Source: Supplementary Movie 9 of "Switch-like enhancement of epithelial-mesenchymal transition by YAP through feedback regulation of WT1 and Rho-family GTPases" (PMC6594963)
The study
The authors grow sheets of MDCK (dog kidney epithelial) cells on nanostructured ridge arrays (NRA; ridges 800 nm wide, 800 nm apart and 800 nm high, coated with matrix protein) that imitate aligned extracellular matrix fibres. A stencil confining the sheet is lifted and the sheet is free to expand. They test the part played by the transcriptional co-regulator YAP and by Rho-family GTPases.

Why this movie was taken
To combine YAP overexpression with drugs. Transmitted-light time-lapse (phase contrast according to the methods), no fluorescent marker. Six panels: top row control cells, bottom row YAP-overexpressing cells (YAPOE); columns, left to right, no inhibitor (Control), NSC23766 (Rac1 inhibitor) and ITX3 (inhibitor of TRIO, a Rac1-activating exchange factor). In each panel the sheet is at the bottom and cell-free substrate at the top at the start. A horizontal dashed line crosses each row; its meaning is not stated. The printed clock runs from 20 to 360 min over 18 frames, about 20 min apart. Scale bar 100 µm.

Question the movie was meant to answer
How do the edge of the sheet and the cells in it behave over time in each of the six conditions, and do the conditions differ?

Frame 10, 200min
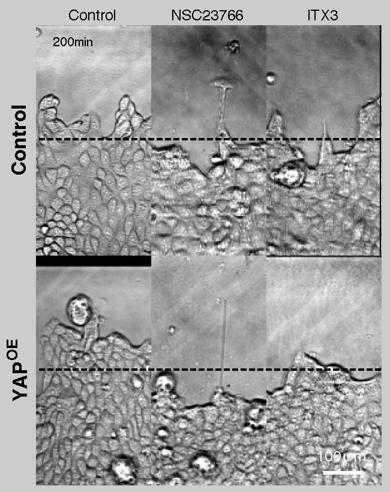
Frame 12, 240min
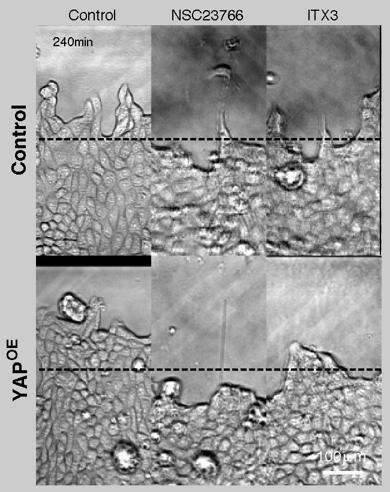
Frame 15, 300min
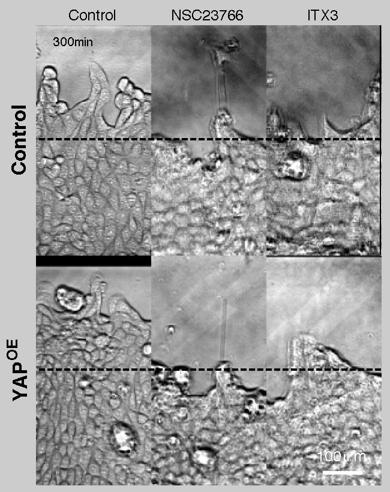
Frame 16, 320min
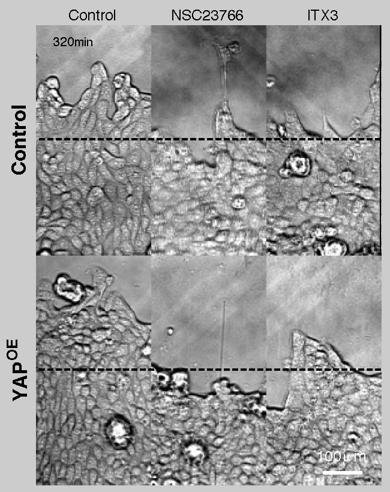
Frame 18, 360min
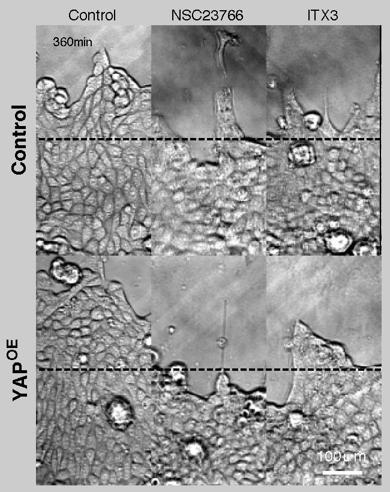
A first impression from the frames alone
The sheet may first pull a clump back toward itself, then carry it forward. Seen: the clump lies nearly still ahead of the margin until about 160 min. Between 160 and 200 min, as the leader group arrives, it shifts toward the sheet by roughly 40 µm (contact-sheet estimate). It then reverses and moves outward with the front, by about 100 µm by 360 min; this is a minimum, because the reframing at 320 min works against it. Inference: leaders may grip the loosely attached clump, draw it rearward by traction or retrograde flow, and then carry it along. If so, the clump is an accidental force probe at the front of the most coordinated sheet. The notes do not describe this reversal. Stage drift, medium flow or spontaneous rolling could mimic it.

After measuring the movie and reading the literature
Free clump moves inward, then rides the front
One loose clump lying ahead of a sheet of YAP-overexpressing cells moved about 50 µm towards the sheet and was then carried outward with it, but it began moving before any visible contact, and two other loose objects in these movies also drifted inward untouched, so pulling by leader cells is not shown.

The pulling explanation fails one of its own tests, and the others cannot be run. The observation itself is sound, but it is a single event.

Ahead of the untreated YAPOE sheet lies a refractile clump about 80 µm long, probably a ball of cells. For 100 minutes it scarcely moves. It then goes toward the sheet, is innermost at 200-220 min, and afterwards travels outward with the front. A speck in the same panel shifts less than 1 px, in the opposite direction, while the clump moves inward about 20 px, or 50 µm. Corrected for the reframing at 320 min, the outward leg is about 115 µm, and the clump ends about 60 µm beyond where it began.

The proposed cause was that leader cells grip the clump and draw it rearward. The first reader's own refuting condition was motion before any protrusion touches it. Between 100 and 160 min the clump shifts about 13 µm and tilts, with the visible gap to the leader's tip still 28 µm at 160 min. The faster part, 55-60 µm per hour, falls in the intervals containing and following first visible contact, when the clump settles against the leader's flank and into a notch. A leader that merely pushed would have sent it outward, so traction after contact remains possible. Frames 20 min apart cannot say which came first.

Comparisons weaken the case. All three loose objects I followed drift inward before visible contact: this clump, debris in the control panel with NSC23766 (20-25 µm, the leader's fan still 48 µm away), and a free cell in movie 10. Of three objects met by a leader, only this clump moves clearly inward then. The NSC23766 debris shows no clear inward pull and later goes outward, and debris stuck to the substrate in movie 8 does not move at all when a leader cell overlaps it. Rolling, medium movement or crawling by the clump may explain the early part and perhaps more.

The paper measures cell speeds. The passages and figures of this experiment that I read (Fig. 5c, Fig. 2b, Supplementary Fig. 14) do not mention the clump. The nearest known result is rearward carriage of small beads on lamellipodia, fast enough for what is seen (PMC5299216); spreading monolayers also push large particles away (PMC5691206). What is left is one inward-then-outward sequence of unknown cause, which says nothing of YAP or of force. The original 5-min frames would be the first test, then beads of defined adhesion ahead of the sheet.

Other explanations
1. Stage drift or reframing: excluded for the inward step (speck moves under 1 px, other direction); it affects f16-18 and was corrected. <2%.
2. Self-movement of a living clump: for, hook, tilt and re-orientation in f6-9 and pre-contact motion; against, nearly still for 100 min and no visible lamella toward the sheet. About 25% as main cause. Viability untested.
3. Passive rolling, convection, tilt or medium flow: for, inward drift in 3 of 3 loose objects followed; against, no shared time course (YAPOE clump still while NSC23766 debris drifts), but these are separate fields. About 30% as main cause.
4. An unresolved thin protrusion from the leader touching early: would rescue pulling; at f7 it must span about 50 µm with no sign of it in this compressed movie. About 10-15%, overlapping with pulling.
5. Long-range attraction through substrate strain or a soluble signal: no evidence, not tested. <3%.

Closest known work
PMC5299216 (opened by keyword), nearest: polylysine beads bound at the lamellipodial edge of Swiss 3T3 cells move rearward at 46 nm/s, mainly by actin polymerisation. Same: an object touching a leading edge can move rearward, at a speed (about 166 µm/h) ample for the 55-60 µm/h here. Differs: 1 µm coated beads on single cells, no cell clump, no sheet, no later forward carriage.
PMC5691206 (opened by keyword): monolayers spreading from aggregates take up small particles; those above about 5 µm are pushed away. Same: a sheet moves loose objects in its way, as in the outward leg; differs: no inward step.
PMC6364505 (abstract only): Dictyostelium cells carry particles by unspecific adhesion; single amoebae.
PMC6110746 (abstract only): followers pull on future leaders; no free clump.
PMC7387529 (abstract only): spheroid fusion.
Left as new: only the one-off inward-then-outward sequence of a large clump at a sheet front, cause unknown. Six short searches; absence from print is not established.

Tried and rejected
Automatic tracking of the clump through contact: fails or blends with the leader; outlines read from enlargements instead. First centroid of the NSC23766 debris was contaminated by the leader, and template tracking gave r 0.4-0.9 and a spurious outward jump at f12; the high-pass centroid shows y 45-46 through f13 and fails from f14, where the enlargements were read. Automatic tracking of the free cell in movie 10 picked a panel edge in several frames; its path is read from gridded images. Drift as cause: rejected. General pulling of objects by leaders: rejected, stuck debris does not move. The clump in YAPOE+NSC23766 as a repeat: rejected, it already sits on a finger and goes in and out with it. The clump as a force probe: rejected, adhesion and viability unknown.

